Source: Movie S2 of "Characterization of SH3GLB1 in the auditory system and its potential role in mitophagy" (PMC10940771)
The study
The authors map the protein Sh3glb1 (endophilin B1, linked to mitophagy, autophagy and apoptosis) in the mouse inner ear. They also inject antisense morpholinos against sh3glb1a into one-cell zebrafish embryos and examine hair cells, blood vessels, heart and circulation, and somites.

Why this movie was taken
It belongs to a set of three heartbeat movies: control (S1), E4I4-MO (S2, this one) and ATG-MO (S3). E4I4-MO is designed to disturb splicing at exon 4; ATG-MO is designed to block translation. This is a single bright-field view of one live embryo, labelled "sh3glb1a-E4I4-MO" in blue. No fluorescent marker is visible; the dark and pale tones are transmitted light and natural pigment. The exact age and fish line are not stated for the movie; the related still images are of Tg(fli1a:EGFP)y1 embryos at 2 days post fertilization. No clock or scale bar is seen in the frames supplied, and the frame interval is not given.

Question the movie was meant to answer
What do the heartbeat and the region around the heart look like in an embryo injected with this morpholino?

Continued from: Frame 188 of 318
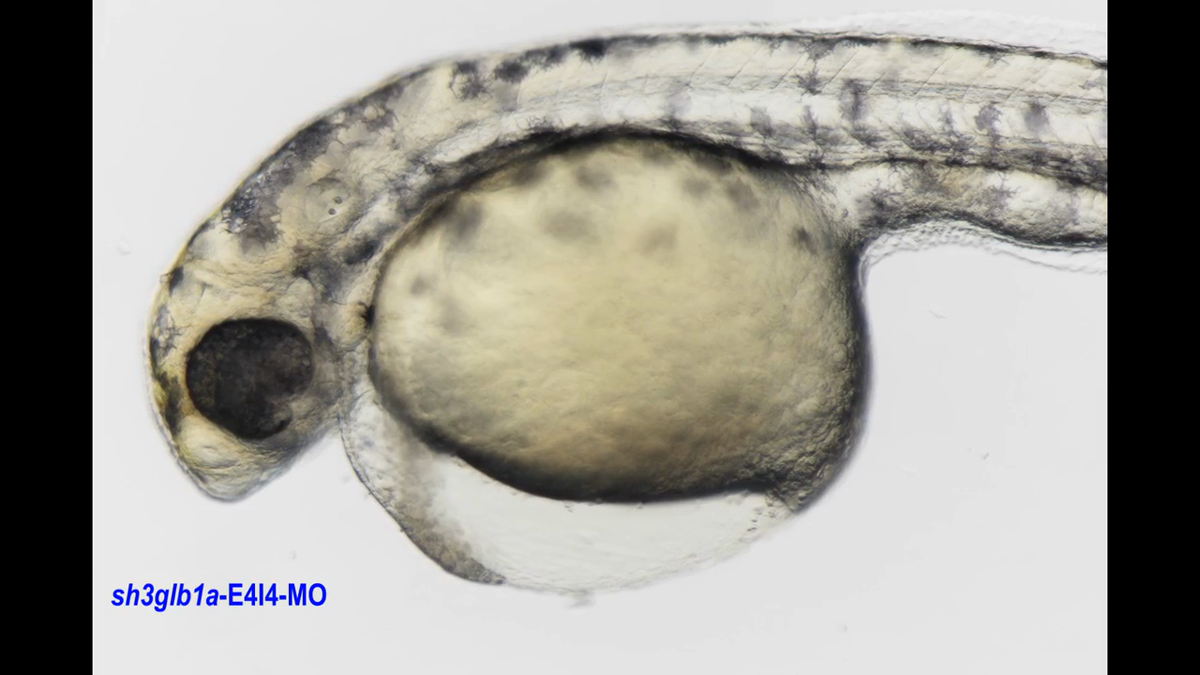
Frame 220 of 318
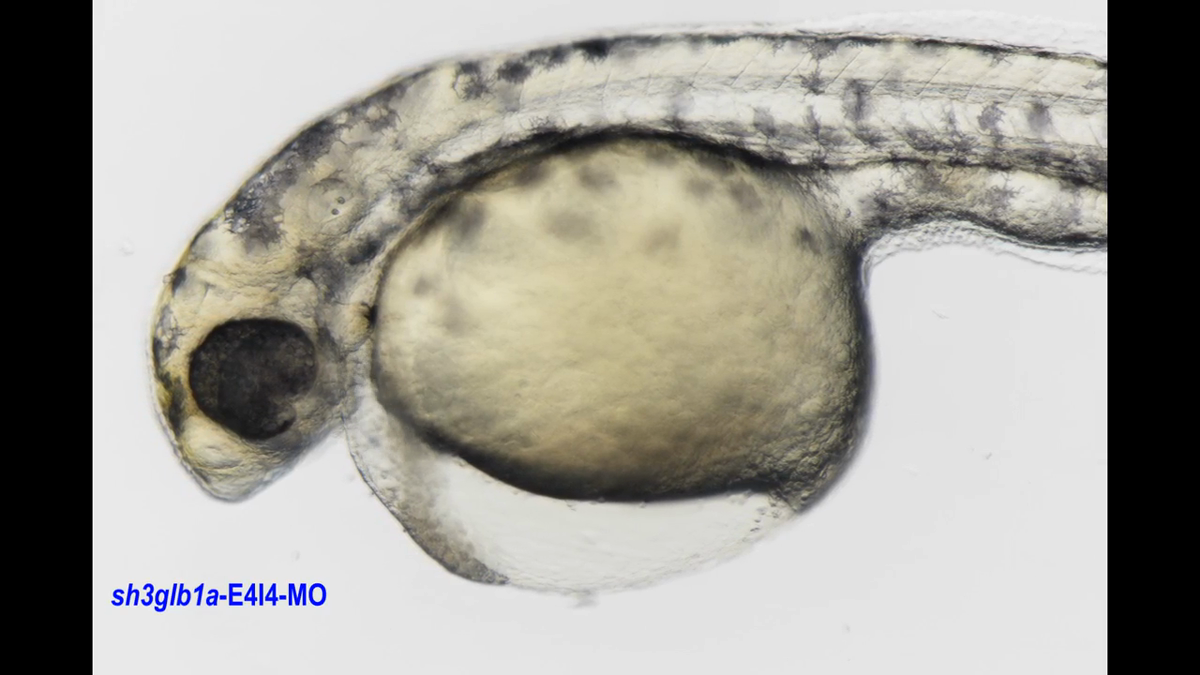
The heart continues to beat and is contracted at frame 220. After a shallow pull from about frame 201 to 206, the wall and the yolk margin part, then converge again from frame 219, so that the gap between them is narrow and darkened at the end. These onsets are eighteen frames apart. The wall behind the eye moves toward the yolk and the yolk margin toward the head, opposite movements that passive drift cannot produce.

The eye, ear vesicle and trunk share the same slow tailward shift, with the particles in the medium, and show no bending against one another. The grainy strip neither shortens nor thickens, which supports its being wall tissue and not heart muscle. A recurring contraction does not tell us the stroke volume, and no blood-coloured chamber or stream is resolved. The oedema keeps its size, so the fluid imbalance persists alongside a working pacemaker and contracting muscle.

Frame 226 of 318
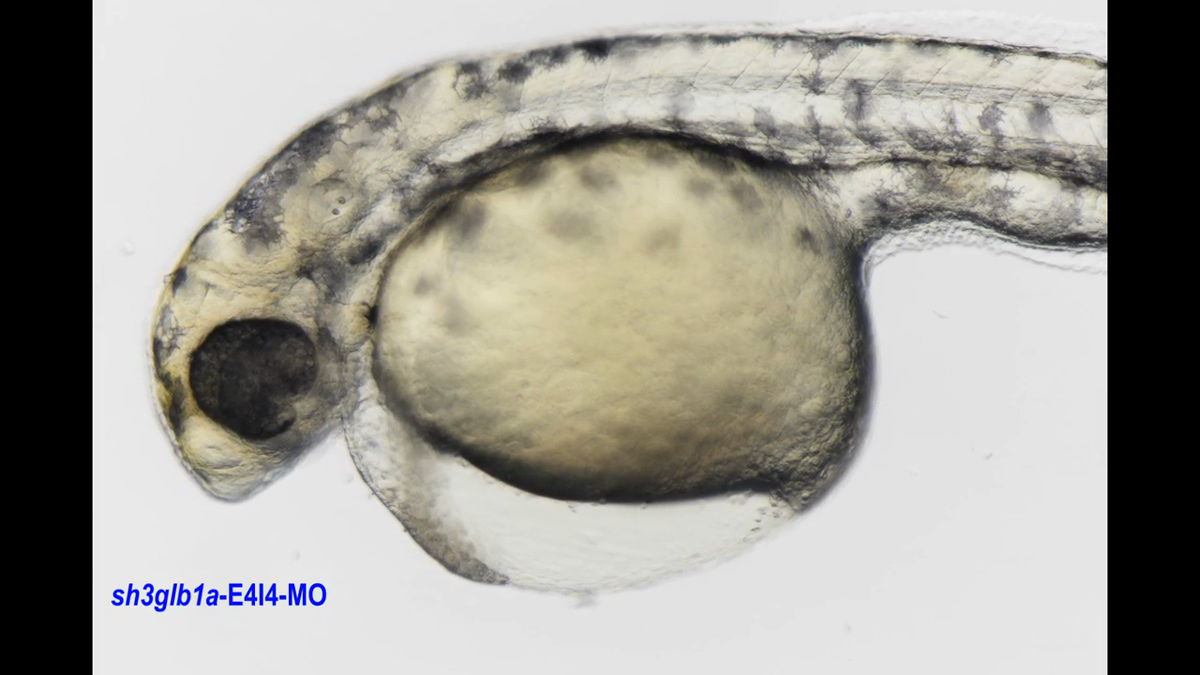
The heart relaxes from the contraction that was in progress six frames ago. The wall behind the eye moves outward, the yolk's front margin falls back, and the fluid gap between them widens and brightens by frame 226. The eye, ear vesicle, trunk and grainy strip do not join in beyond the common drift of the view. The outward movement of the wall is therefore the relaxation half of a beat, repeating the recoil that followed earlier contractions.

Whether the wall is pulled by tissue attached to the heart, or drawn in as the shrinking heart displaces less of the surrounding fluid, cannot be separated here. Either would move a thin, stretched wall only slightly, because the large fluid space cushions the heart. No chamber interior or blood stream is visible, so this is evidence of mechanical contraction and relaxation but not of output. The oedema is unchanged.

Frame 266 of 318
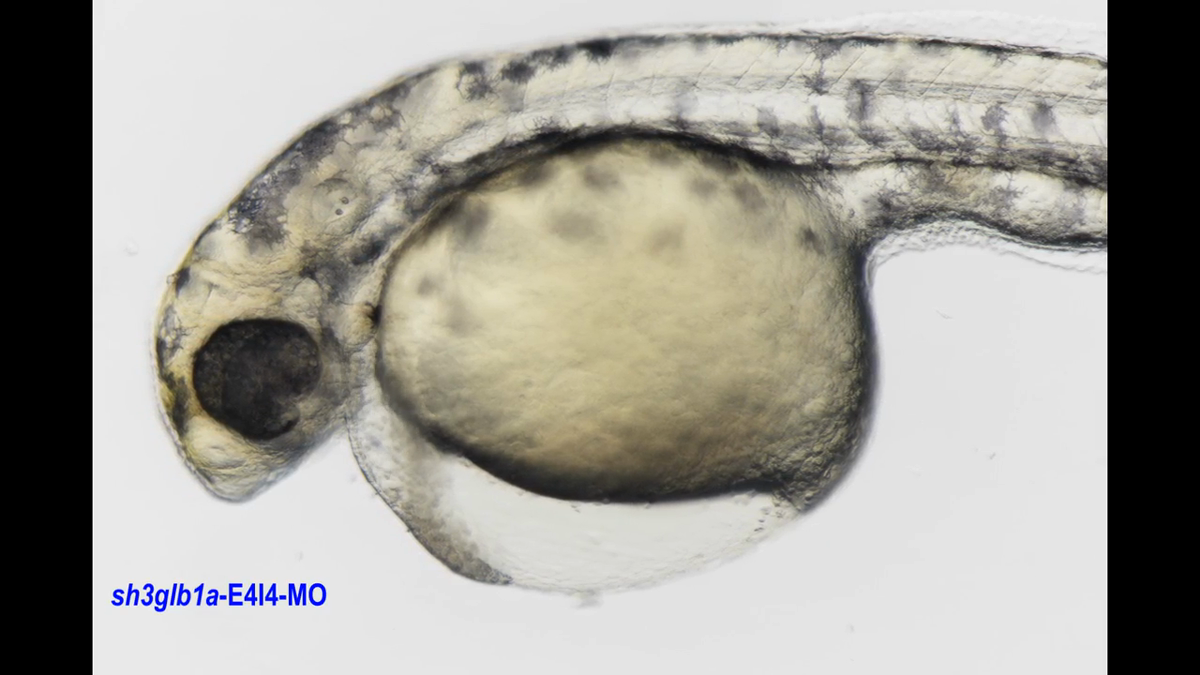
The heart beats twice more in this interval and is relaxed at frame 266. One deep contraction runs from about frame 238 to 243 and another, shallower as sampled, from frame 257 to 262; each brings the wall behind the eye and the yolk margin toward one another and then releases them. The onsets are nineteen frames apart. The rhythm that has recurred since the start therefore persists.

The eye, ear, yolk and trunk all shift tailward equally with the loose particles, so the embryo is not bending or settling on its trunk. The local pull stands out only against that shared drift. No blood-coloured chamber fills or empties and no stream is seen, so the contractions may be moving little blood. The unchanged oedema shows that the fluid imbalance persists, but not whether weak pumping, leaky tissue or some other fault caused it.

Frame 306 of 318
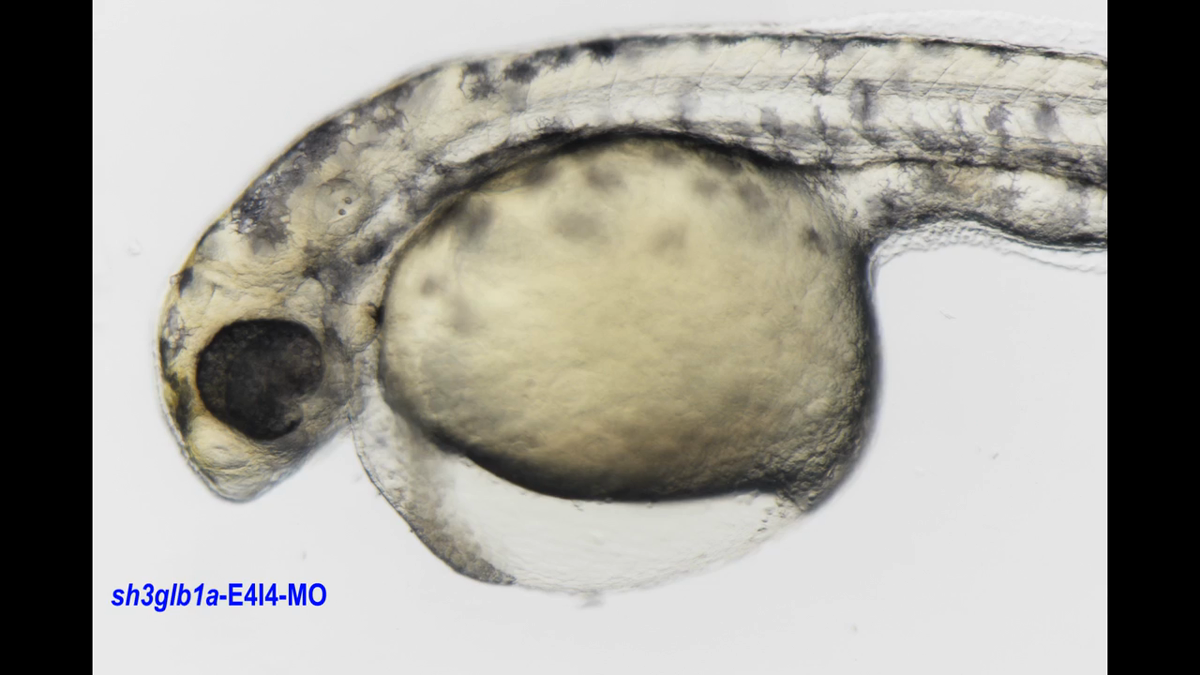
The heart is still beating and is contracted at frame 306. A moderate pull from about frame 283 to 288 releases, and a deeper one begins at frame 301, with the wall behind the eye again drawn toward the yolk and the yolk margin moved toward the head. The onsets are eighteen frames apart. The recoil between them reopens the gap, so this is a repeated contraction and not progressive collapse of the cavity.

The shift shared by eye, ear, rear yolk and trunk is again matched by the loose particles, so it is drift of the view. The dark spot between eye and yolk is carried along and adds little. The strip again neither shortens nor thickens. The persistent oedema fits poor cardiac output despite rhythmic beating, but leaky tissues or morpholino toxicity could also sustain it, and no blood-coloured chamber or stream is visible to test this.

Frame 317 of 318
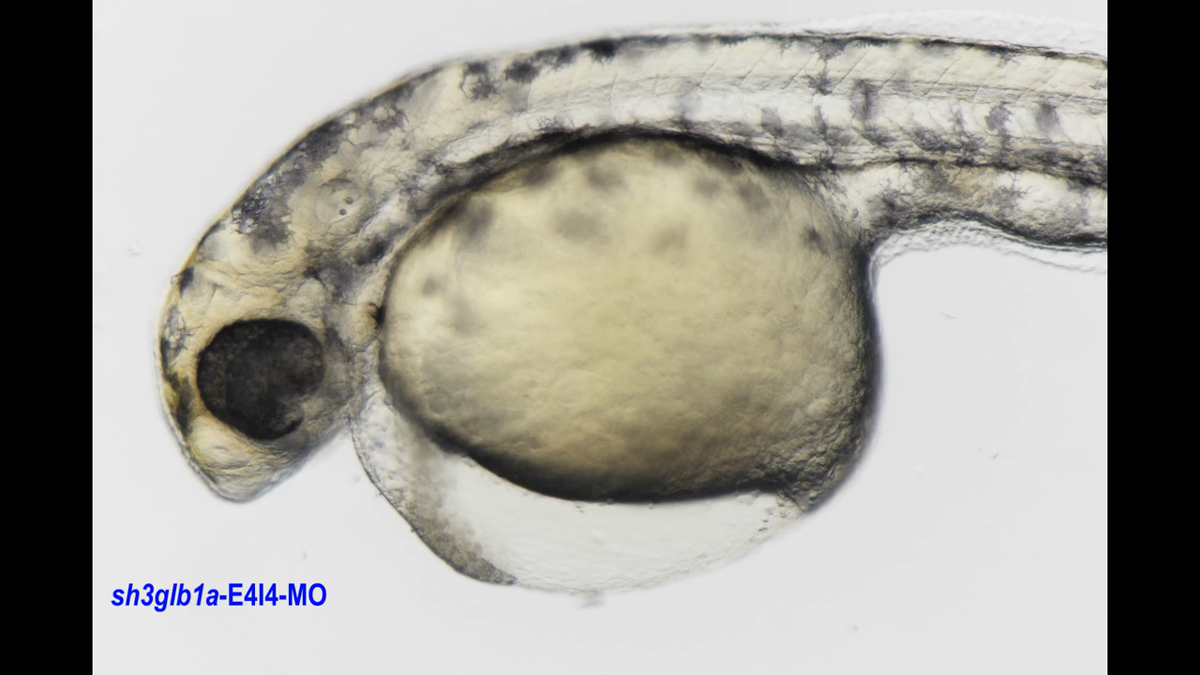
The heart relaxes after its last sampled contraction and the clip ends between beats. At frame 307 the wall behind the eye springs away from the yolk and the gap reopens, and it remains open at frame 317. The eye, ear vesicle and trunk keep their relative places, so this is the same local recoil that followed earlier contractions.

Across the clip the embryo shows rhythmic contractions at a heart-like site in the presence of severe oedema, about fifteen of them at roughly twenty-frame spacing. Their movement is small and no pooled or streaming blood can be made out, which would fit a heart that beats but moves little blood. The grainy strip keeps its shape and is probably wall tissue, perhaps hatching gland. Arrest is excluded, but stroke volume is not measured, and neither a mitophagy defect nor freedom from morpholino toxicity can be concluded from this view.

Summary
At about two days, a zebrafish heart normally collects blood crossing the yolk and pumps it to the gill arches and aorta. This embryo has a large, clear fluid space beneath the yolk, probably pericardial and perhaps extending into the yolk sac. It is present at frame 1 and does not change in size through frame 317, so the fluid imbalance predates filming.

The heart is beating. About fifteen times, beginning near frames 14, 39, 57, 76, 94, 119, 139, 157, 176, 201, 219, 238, 257, 283 and 301, the front wall behind the eye is drawn toward the yolk while the yolk's front margin moves toward the head, and both then spring back. A thin arched border in the gap between them is lost during each contraction and sharpens again before the next. The movement is only a few per cent of the eye's width. The eye, ear, yolk, trunk and loose particles also shift tailward equally, which is drift of the view. No chamber holds visible blood colour, and no stream of blood is seen.

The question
The movie answers most of it. The heart contracts rhythmically, about every twenty frames, and the region around it is severely oedematous, with a stretched thin wall and intact head and trunk. If the movies share a frame rate and no cycles were missed, the beat is slower than in the companion control, which repeats every fifteen frames or so. That is tentative: camera views are held for about six frames, giving three or four views per beat, and a much faster rhythm could look the same; no clock is given. The control heart is coloured by blood and its trunk vessels show flow; here neither is detected, which suggests weak or absent circulation. Unequal beat depth may be a sampling effect. Comparison of single embryos, which may differ in developmental stage, cannot link these features to sh3glb1a loss, mitophagy or morpholino specificity.

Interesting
First, the heart contracts but no moving blood can be detected. The companion tail movie labelled with the same morpholino also shows no flow, whereas the control tail shows strong flow in its main and segmental vessels. Contraction may be too weak to propel blood, the outflow may be blocked, or few blood cells may have formed; confidence in rhythmic contraction is high and in any of these causes low. High-speed imaging with myocardial and red-cell reporters would separate them.

Second, the two otoliths are small and lie close together in the ear vesicle, and they and the eye are smaller than in the control view as displayed. This could reflect general developmental delay or altered ear growth, but confidence is low because magnification and exact stage are not stated and an oblique view also brings otoliths together. Stage-matched controls in side and top views, with vesicle size and otolith spacing measured, would test it.

Third, the grainy strip on the stretched wall keeps its shape through every beat, so it is probably hatching gland displaced by the swelling rather than heart. In other work, granule-filled hatching gland cells cover the pericardial region of the yolk at two days (PMC5412296). Confidence is moderate. Staining for a hatching enzyme, such as he1.1, alongside a myocardial marker would distinguish them.

